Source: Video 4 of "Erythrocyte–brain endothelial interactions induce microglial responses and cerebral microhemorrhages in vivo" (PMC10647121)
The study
The authors treat mouse red blood cells (RBC) with the oxidative stressor tert-butylhydroperoxide (t-BHP) to age them artificially, or with PBS as control, label them, inject them intravenously into adult male Tie2-GFP mice, and use live imaging and post-mortem histology to study how they interact with brain vessels.

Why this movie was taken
It is a live two-photon recording through a cranial window over the somatosensory cortex of an anaesthetised mouse, 24 h after injection of t-BHP-treated RBC. The same capillaries had been filmed in this mouse at 4 h (Video 3). Green is GFP in endothelial cells, outlining vessels; red is PKH26 on the injected RBC, so the mouse's own RBC are not labelled. Single merged panel, no labels, printed clock or scale bar. The paper gives 32 frames per second for high-resolution capillary recordings of 3 to 5 min; whether the 80 frames of this file keep that rate is not stated.

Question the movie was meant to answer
24 h after injection, are labelled RBC present in these capillaries, and do they move or stay in place during the recording?

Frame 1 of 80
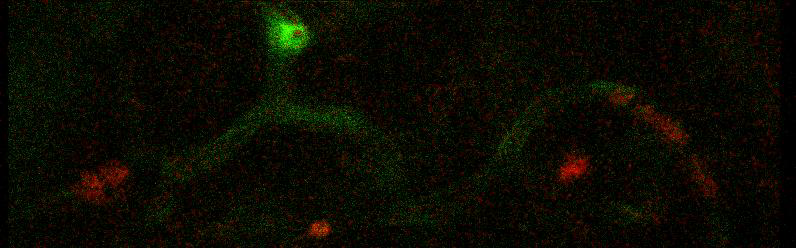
Cortical capillaries are endothelial tubes about as wide as one red cell, so erythrocytes normally deform and pass through in single file, delivering oxygen within a fraction of a second. Here Tie2-GFP endothelium forms a forked capillary and an arched one, and the fork's right branch appears to dip into a dimmer stretch and join the arch, so the two are probably parts of one network. The intense GFP at the top of the fork's stem is probably a thick endothelial cell body around its nucleus, or a vessel turning or branching along the optical axis.

The experiment asks whether oxidatively aged red cells still transit freely. In other work, t-BHP makes red cells expose phosphatidylserine, which promotes their adhesion to and uptake by brain endothelial cells in culture [PMC8365766]; stiffening and clearance by macrophages are also expected. Persistence in brain capillaries at 24 h would therefore suggest retention.

PKH26-labelled material is clearly present: elongated segments line up along one limb of the arch, as expected of red cells confined in a narrow lumen, while the fork's branches carry little. Compact PKH26 bodies also lie beneath the arch, near one fork branch and below the fork. The largest lies along a faint GFP-positive strip leading toward the fork's left branch, so it may be in a dim or out-of-plane capillary; the others could be outside the lumen, or be membrane dye taken up by another cell. One frame cannot distinguish stalled from flowing cells, and unlabelled host cells could be passing unseen; whether these bodies hold position is the test.

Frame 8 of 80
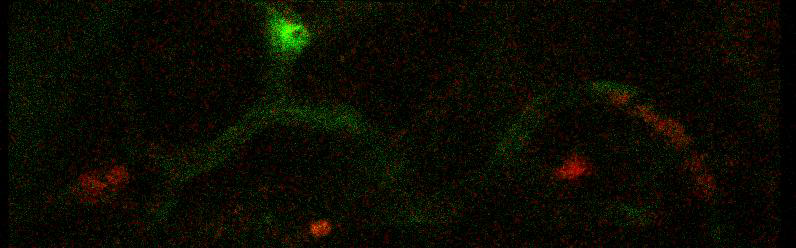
The PKH26-labelled cells are being held in place rather than carried by flow. The file of elongated segments in the arch's limb stays at the same points along the lumen, and the three compact bodies keep their positions too. Brief gaps within the file open and close from frame to frame, within the noise, and do not travel along the vessel.

In other work, cortical capillary red cells move at roughly 0.5 to 1 mm/s. Even if these frames were only 1/32 s apart, freely flowing cells should have moved tens of micrometres or left view, and fresh cells would be unlikely to repeat this pattern.

The segments are therefore probably stalled, by reduced deformability, adhesion to endothelium or both; PKH26 retained in vessel-associated cells remains possible. No labelled cell clearly crosses the fork's branches. Whether plasma or unlabelled host cells still pass the held file cannot be seen, so complete occlusion is not shown.

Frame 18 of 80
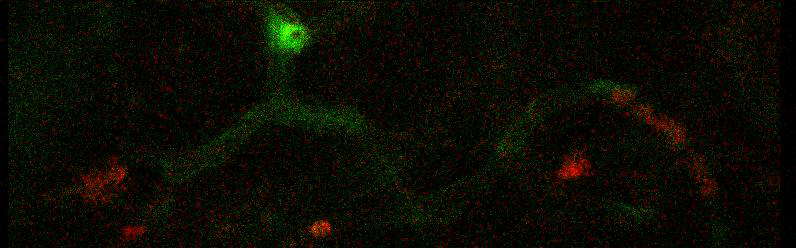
The held cells stay held, but a labelled body has now arrived close by, so some flow probably continues next to the stalled cells. A compact PKH26-labelled body, about the size of the small one below the fork, lies just beyond the faint GFP-positive twig at the end of the fork's left branch. That spot was empty two frames earlier. A shift in focus is unlikely, because the other labelled bodies and the endothelium keep their positions and sharpness.

The simplest reading is a labelled red cell carried in through a perfused capillary, which would mean that some t-BHP-treated cells still circulate at 24 h while others are retained. Its path was not seen, so direction and speed are unknown; if it is gone in the next frames it was passing, if it persists it has lodged.

The file in the arch still occupies the same stretch of lumen, and the large body by the left branch changes only in grainy texture, which strengthens the case for retention.

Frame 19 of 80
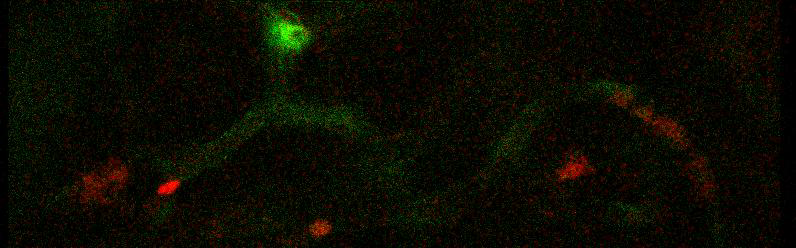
A labelled red cell is moving through the fork's left branch, so this capillary is perfused while the nearby cells stay held. The PKH26 body that had appeared beyond the twig is gone from that spot, and a brighter, sharper one now lies where the twig meets the branch, its long axis along the branch. The simplest reading is one cell advancing toward the fork, so it was passing rather than lodging; two cells in quick succession cannot be excluded. The sharper signal probably means it has come closer to the focal plane.

The step is about two cell lengths, perhaps 11 to 12 µm if a flattened red cell is about 6 µm wide. If frames are 1/32 s apart, that is roughly 0.4 mm/s, plausible for a capillary, though the frame rate is unconfirmed. A smooth, elongated shape fits a red cell confined in a narrow lumen.

The arch's file and the other labelled bodies hold position, so some labelled cells probably still circulate at 24 h while others are retained.

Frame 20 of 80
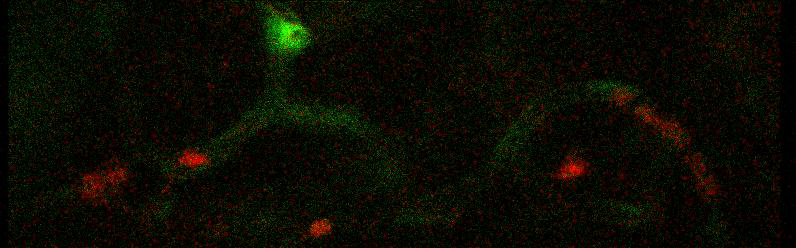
The labelled red cell keeps advancing along the fork's left branch, so blood here is flowing toward the bifurcation. The PKH26 body has left the junction with the twig and now lies farther up the branch, flanked by GFP-positive endothelium, which supports a position in the lumen. A third successive position along one path makes a single travelling cell more likely than separate arrivals.

This step is a little over one cell length, roughly 8 µm, about two thirds of the last. The cell may be slowing, or part of its path may run in depth. It also looks broader, dimmer and more ragged, and no longer lies neatly along the branch; it may be rotating or deforming, but defocus or movement during the scan could do the same.

The arch's file and the three compact bodies remain in place, so transit and retention coexist within a short distance. Which branch the cell enters at the fork is still open.

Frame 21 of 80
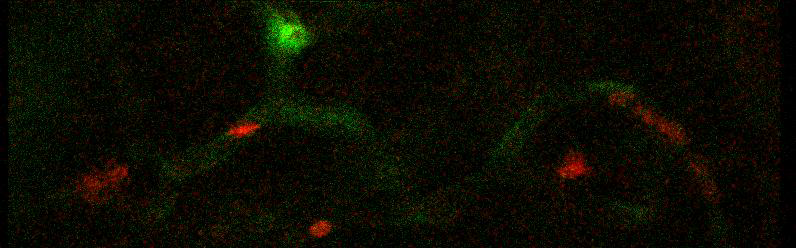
The labelled red cell has kept moving up the left branch and is now just short of the bifurcation, so flow toward the fork persists. Four successive positions along the same GFP-lined path make a single travelling cell the strong reading. This step is nearly two cell lengths, perhaps 12 µm, or about 0.4 mm/s if frames are 1/32 s apart. That is longer than the previous step, so the slowing I suggested there was not sustained; uneven single-file flow or movement in depth could explain the difference.

The cell is again slim, with its long axis roughly along the branch, so its broader, ragged outline was transient. It may have reoriented or deformed and recovered, but a disc turning edge-on would look the same, so this does not measure stiffness.

The arch's file and the three compact bodies stay put, so perfusion of this branch does not dislodge them. The cell has not yet entered either exit from the fork.

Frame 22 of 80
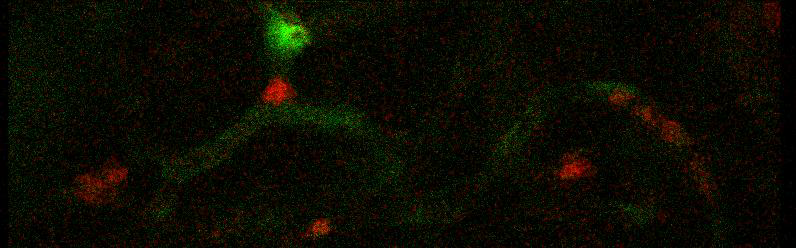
The labelled red cell has rounded the bifurcation into the fork's stem, so blood from the left branch drains, at least partly, into the stem. Its PKH26 signal has left the branch and now sits just past the junction, below the intense GFP-positive endothelium. The path around the bend is again roughly 12 µm, similar to the last step, so the cell did not pause noticeably at the junction.

This makes the stem an outlet for this cell. Whether the fork is a converging junction depends on the right branch, where no labelled cell reveals the flow direction.

The slim cell now looks broad and blunt-cornered, spanning much of the stem. It probably turned or deformed as it took the bend, showing more of its flat face; scanning a moving cell could also distort its outline. Passing this turn suggests it remains deformable enough to transit, unlike the arch's file and three compact bodies, which stay in place.

A dim PKH26 patch also shows beyond the arch, at the corner of the field, where nothing lay a frame before. It may be a second labelled cell in an out-of-focus vessel.

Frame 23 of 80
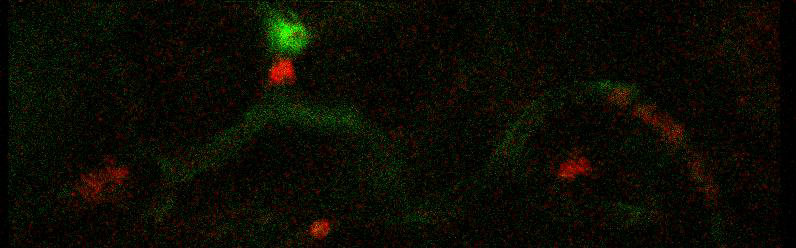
The labelled red cell is still moving up the stem, away from the fork, but its visible advance has dropped sharply. It now lies just short of the intense GFP-positive endothelium, after a step of less than one cell length, perhaps 4 to 5 µm, against about 12 µm for each of the last two. The cell may be slowing where an endothelial cell body narrows the lumen, or the stem may be turning along the optical axis, hiding part of its path. Flow dividing at the fork, with some leaving by the right branch, could also slow it; converging inflow would tend to speed it up unless the stem were wider.

The cell has become narrower and brighter, with a tapered front and a broader, slightly notched rear. This resembles the parachute shape red cells take in capillaries, but scanning a moving cell could produce it too.

The arch's file and the three compact bodies remain held.

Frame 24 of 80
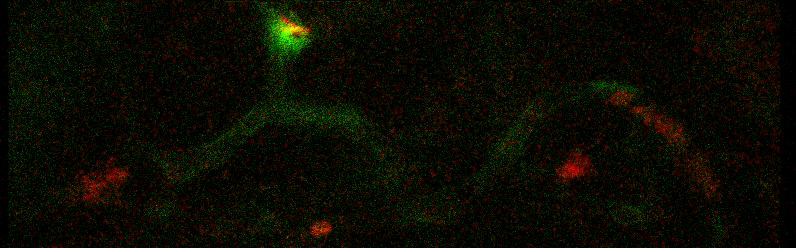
The labelled red cell has reached the strongly GFP-positive part of the stem, so this endothelial bulge does not block it. PKH26 signal has left the stem just below and now forms a thin, oblique streak across the upper part of the GFP signal. The step is roughly 9 µm, about twice the last one, so the cell was not held up just before the bulge, although it has not regained its earlier pace.

Overlap of PKH26 and GFP fits a cell in the lumen with endothelium above, below or around it within the optical section; it is not evidence of uptake. The streak lies more across the stem than along it. The cell may have turned edge-on, or the capillary may be bending in depth so that only a slice of the cell is in focus; scan distortion could contribute. Whether the cell continues or lodges here is not yet known.

The arch's file and the three compact bodies remain held.

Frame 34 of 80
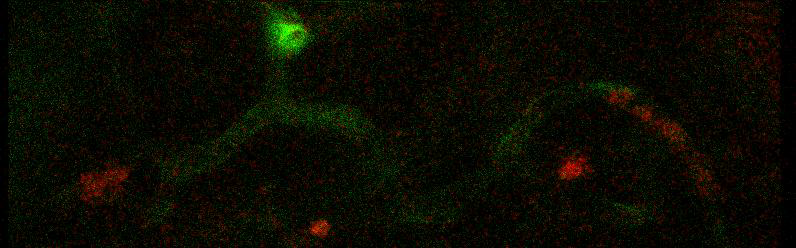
The travelling red cell has cleared the strongly GFP-positive part of the stem and left view, so it did not lodge. Its PKH26 signal slid off the endothelium by only about a third of a cell length in the first frame, as a broad, dim patch, then moved farther along in longer steps while fading, and was gone about five frames after the streak. The fading spread fits a cell moving out of focus in a continuing vessel whose own GFP is barely visible. The short first step could be real slowing, or travel mostly along the optical axis.

The intense GFP has a small dark centre, about 2 µm across, roughly half the width of the stem. It may be a lumen seen nearly end-on, but it is narrow for one and could be a gap within an endothelial cell body. A second GFP-lined tube also leaves this point, on the side away from the cell's exit, so it is probably a branch point as well as a bend, and the cell took the out-of-focus branch.

No other labelled cell clearly follows through the fork, although unlabelled host cells could. The arch's file and the three compact bodies stay held.

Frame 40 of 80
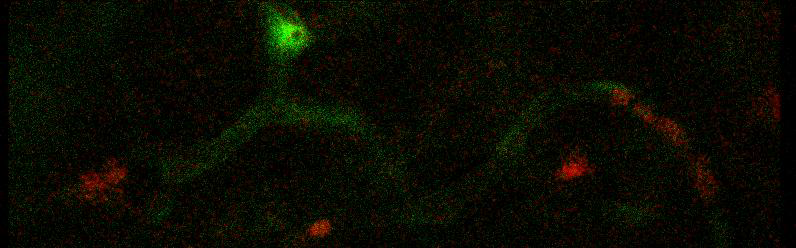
Labelled red cells are probably also passing through a second vessel, beyond the arch at the edge of the field, so the cell that crossed the fork was likely not the only one still circulating at 24 h. A diffuse PKH26 haze brightens briefly near the field's corner and fades. A small compact spot then appears above the level of the arch's file, a stronger one at the field's margin one frame later, and in this frame a patch at the edge, level with the file. Each lasts a single frame in a new place, as expected of moving cells.

A faint, blurred band of GFP runs obliquely through this corner, so the signals probably lie in a vessel outside the focal plane. They jump back and forth rather than forming a traceable path, so direction, speed and number of cells remain unknown. Whether the new patch stays will separate passage from lodging.

The fork carries no visible labelled cell. The arch's file and the three compact bodies keep their places; their ragged outlines vary only within the noise, which extends the evidence for retention.

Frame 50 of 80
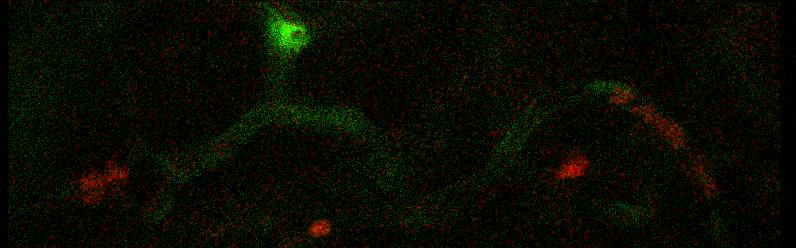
The labelled cell at the edge of the field was passing, not lodging: its compact PKH26 patch is gone in the next frame and does not return. That supports flow in the out-of-focus vessel there, although the cell may have left the field or the focal plane, so its direction stays unknown. The remaining faint specks beyond the arch barely rise above the noise.

No labelled cell visibly crosses the fork, which is not evidence that its flow has stopped, because unlabelled host cells should greatly outnumber injected ones.

The arch's file and the three compact bodies hold their positions, and the lowest segment's fainter look is within the flicker between frames. The retained cells have now outlasted both transits. Yet 50 frames would be only about 1.6 s at 32 frames per second, and in other work spontaneous capillary stalls can last from seconds to minutes [PMC12340613]. This clip alone therefore cannot separate a brief stall from lasting adhesion.

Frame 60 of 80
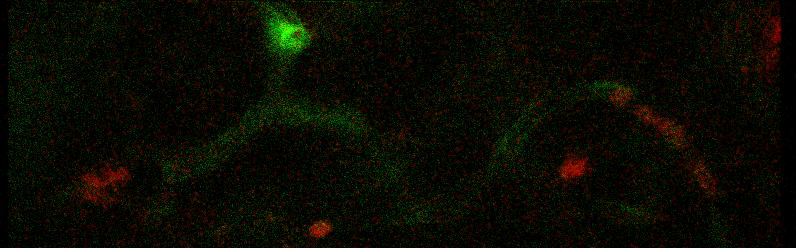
Labelled red cells are probably still travelling through the out-of-focus vessel beyond the arch. After a quiet stretch, strong PKH26 signal appears at the edge of the field near its upper corner, where nothing stood above the noise one frame earlier. Its position overlaps the earlier haze and the blurred GFP band there, which fits a further passage along the same vessel and supports continuing flow. The signal is longer than the compact held bodies and has two brighter parts, so it could be two cells in file or one moving cell stretched by the scan. The field cuts it off and no sharp GFP-lined wall is visible, so number, direction and speed stay open; coming frames will show whether it passes or lodges.

No labelled cell visibly crosses the fork. The arch's file and the three compact bodies stay in place, the large one changing only in texture, so intermittent traffic and retention still coexist in neighbouring vessels.

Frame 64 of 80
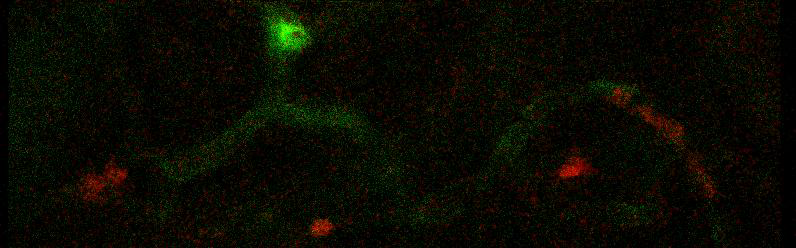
The labelled cell or cells in the out-of-focus vessel beyond the arch were passing, not lodging: the strong PKH26 signal at the field's edge is gone one frame later and has not returned. A focus shift is unlikely, because the arch's file and the endothelium remain as sharp as before. The cell may have left the field or moved out of the focal plane, so direction and speed stay unknown. Visibility in a single frame fits brisk flow and makes a long signal stretched by the scan plausible, though two cells in file remain possible.

This traffic also acts as an internal control. Moving labelled cells appear and vanish between neighbouring frames, so the fixed positions of the arch's file and the three compact bodies cannot be explained by frames taken too close together to show movement. Their small changes in outline stay within the noise. No labelled cell visibly crosses the fork.

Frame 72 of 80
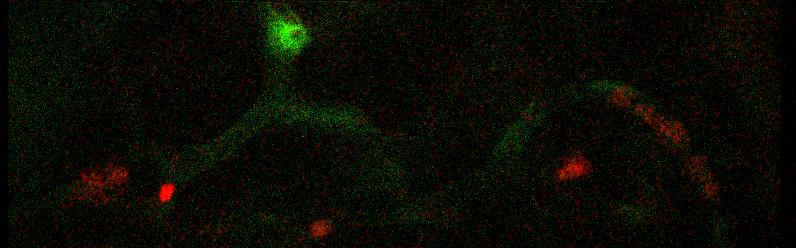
A second labelled red cell is entering the fork's left branch by the route the first one took, so this capillary was still perfused, or had resumed flow, after a long stretch with no visible labelled cell. A PKH26-labelled body appears beyond the faint GFP-positive twig, and one frame later a brighter, sharper body lies where the twig meets the branch. The simplest reading is one cell moving toward the fork, covering just over two cell lengths, perhaps 11 to 12 µm, almost exactly the first cell's opening step. The repeat supports the twig as the branch's feeding segment.

This cell is smooth and intensely labelled, whereas the large held body nearby is dimmer and ragged. Focus may explain that, but dye loss or breakdown of the retained cells is possible.

The arch's file and the three compact bodies stay put. Whether this cell also turns into the stem will test how consistent that outlet is.

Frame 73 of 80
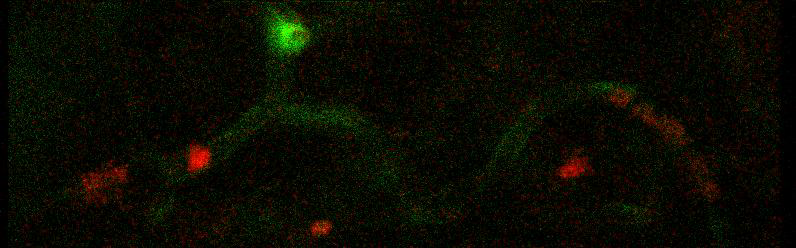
The second labelled red cell is following the first one's route up the left branch, so flow here is still directed toward the fork. Its PKH26 signal has left the junction with the twig and now lies farther along the GFP-lined branch, which makes one advancing cell the strong reading. The step is roughly 9 to 10 µm, about 0.3 mm/s if frames are 1/32 s apart. That is slightly longer than the first cell's 8 µm over this stretch, too small a difference in single steps to show that flow has changed.

The cell has gone from slim and smooth to broad and blunt-cornered. The first cell also broadened here, so the vessel's local geometry, probably a bend or a tilt in depth that turns the cell's flat face into view, is a better explanation than a property of one cell. Scan distortion could still contribute.

The neighbouring large body, the other two compact bodies and the arch's file remain held.

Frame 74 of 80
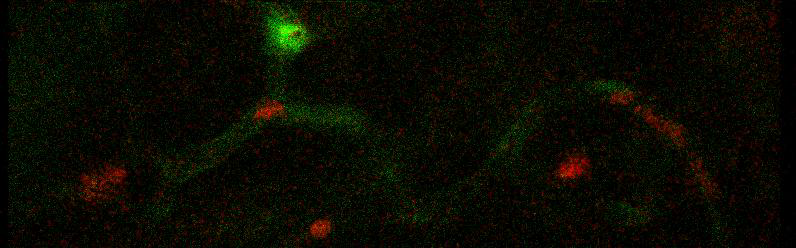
The second labelled red cell has reached the bifurcation, so flow in the left branch is still carrying cells toward the fork, this time with a longer step. Its PKH26 signal has left the mid-branch and now lies at the junction, almost three cell lengths on, perhaps 17 to 18 µm, or roughly 0.55 mm/s if frames are 1/32 s apart. The first cell covered about 12 µm from a similar position and was still short of the fork. This cell therefore seems to have sped up, as single-file capillary flow often does, though movement in depth could distort either step.

The cell has become elongated, dimmer and slightly arched over the junction. It may be bending as the flow turns, but tilt, defocus or scanning a moving cell could look the same. Its exit is not yet decided.

The arch's file and the three compact bodies remain held.

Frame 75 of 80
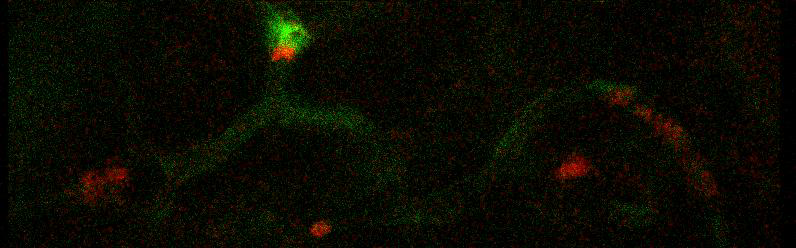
The second labelled red cell has also turned into the fork's stem, so both labelled cells seen in the left branch took this outlet. Its PKH26 signal has left the junction and now lies against the near edge of the GFP-positive ring, partly overlapping it, as expected of a cell entering the bend in depth. Two cells are too few to show that all left-branch flow goes this way, and the right branch's direction is still unknown.

The step is about two cell lengths, perhaps 12 to 13 µm, or about 0.4 mm/s if frames are 1/32 s apart. The first cell took two steps over much the same stretch, slowing before the ring, so a fixed narrowing is a poor explanation for that delay; varying flow fits better.

The cell is compact and bright again, with a notched rear like the first cell's here. That repeat suggests deformation or tilt in the stem, though scan distortion remains possible.

The arch's file and the three compact bodies stay held.

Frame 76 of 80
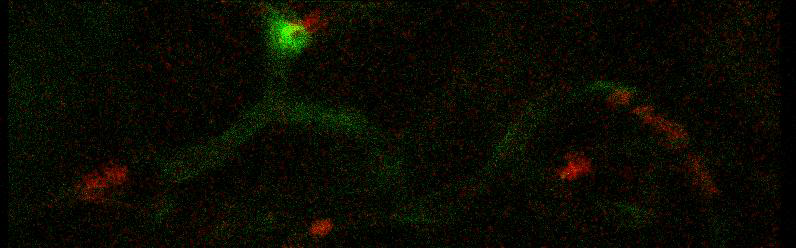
The second labelled red cell has passed the bend marked by the GFP-positive ring without lodging, and is now in the vessel beyond it. Its PKH26 signal has left the near edge of the ring and reappears on the far side, still touching the rim, as a dimmer, more diffuse patch. The first cell showed the same broad, dim patch here just before it faded, so both probably follow one continuing vessel that leaves the focal plane and whose GFP is barely visible.

The visible step is only a little over one cell length, perhaps 8 µm, shorter than the last. The first cell's visible advance also shortened at the ring. A shared drop at the same place fits a path running partly in depth, where travel is hidden, at least as well as real slowing, so the true speed cannot be read here. The first cell was caught as a streak over the ring; this one crossed between frames, which fits faster passage or simply different timing.

The arch's file and the three compact bodies remain held.

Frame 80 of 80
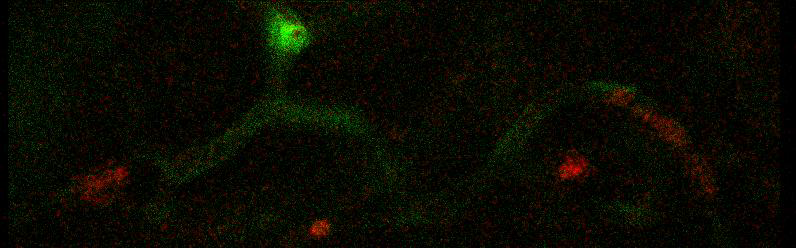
The second labelled red cell has also left through the vessel beyond the bend, so neither cell that crossed the fork lodged. Its PKH26 signal is a fainter, more spread patch farther from the GFP-positive ring one frame later, then fades out, repeating the first cell's exit and supporting a shared path out of focus. The ring and its small dark centre look the same before and after the passage.

The arch's file and the three compact bodies end the clip where they began, their ragged edges varying only within the noise. At 24 h, then, labelled material is both held in place and carried past it by flow. Reduced deformability or adhesion to endothelium probably explains the holding, but PKH26 retained in vessel-associated cells is not excluded.

The clip cannot show how long the holding lasts, whether the file blocks its capillary, or whether t-BHP caused it; those need the 4 h recording, a plasma label and PBS-treated cells.

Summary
Cortical capillaries carry red cells in single file through endothelial tubes about one cell wide, so one stiff or adherent cell can hold up those behind it. Here PKH26-labelled material behaved in two ways. A file of segments in one limb of the arched capillary and three compact bodies nearby kept their positions from frame 1 to 80.

Meanwhile, two labelled cells came up the fork's left branch and turned into its stem. The first appeared at frame 18, rounded the junction by frame 22, reached the strongly GFP-positive bend at frame 24 and faded out by about frame 29. The second appeared at frame 71, was at the fork at 74, past the bend at 76 and gone by about 79. Brief signals at the field's edge (frames 22, 34–35, 38–40 and 60) suggest traffic in another, out-of-focus vessel, where GFP forms only a blurred band.

At 32 frames per second, the clip lasts 2.5 s and most steps correspond to roughly 0.25–0.55 mm/s, taking a flattened red cell as about 6 µm wide. These are plausible capillary speeds, somewhat below baseline means of 0.9–1.0 mm/s in one mouse study [PMC12081204], but they do not prove the frame rate.

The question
Partly answered. Labelled material is clearly present at 24 h, and most of what is visible stays in place: the arch's file and the three compact bodies shift by less than about half a micrometre over the clip. A minority moves, shown by the two transits (frames 18–28 and 71–78). These also show that the frame interval is long enough to reveal flow, so the fixed positions are real.

Video 3 shows the same network at 4 h, with labelled cells held at the fork's junction, in the arch's other limb and in the stretch between, and no visible transit. At 24 h those places are clear, and the file lies in the opposite limb. Retention in this network has therefore partly turned over: the arch's file is not simply the 4 h stall left in place. Only the large body and the one beneath the arch lie near bodies seen at 4 h.

The clip does not show that every held body is an intact red cell inside a lumen, how long it has been held, or whether its capillary is blocked. It cannot attribute retention to t-BHP by itself: in the 1 h PBS recording (Video 1) a cell stays put for most of the clip and then leaves. In the 24 h PBS recording (Video 2) no capillary cell stays throughout, but that is one field of different vessels.

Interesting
1. The held bodies are dimmer than most views of the passing cells, and several are ragged. The large body lies along a faint GFP-lined capillary, but the one beneath the arch has no clear vessel. Held bodies also carry some signal in the GFP channel, which passing cells do not add. This could be surrounding endothelium, or autofluorescence of degrading cells or of a phagocyte. Brain endothelial cells engulf t-BHP-treated red cells in culture [PMC8365766]. Confidence is low, because focus and noise could contribute. Test with z-stacks, a plasma dye, and histology for haemoglobin, microglia and endothelium.

2. The arch holds several segments in line, and the fork's right branch appears to lead into it. A stall there could leave little flow in the right branch and favour the stem, the outlet both cells took; the right branch could equally be an inflow. Confidence in the coexistence is high, in the mechanism low. Test by tracking unlabelled cells as shadows in labelled plasma, and by blocking phosphatidylserine-mediated adhesion.

3. Both transiting cells took the stem, but their steps varied, and only the first slowed before the bend. Fluctuating flow fits better than a fixed narrowing. Both then made shorter visible steps at the bend, where travel in depth is hidden. Confidence is moderate to low with two cells. Test with line scans in all three branches and by comparing labelled with host cells, which would also show whether circulating survivors are less rigid.

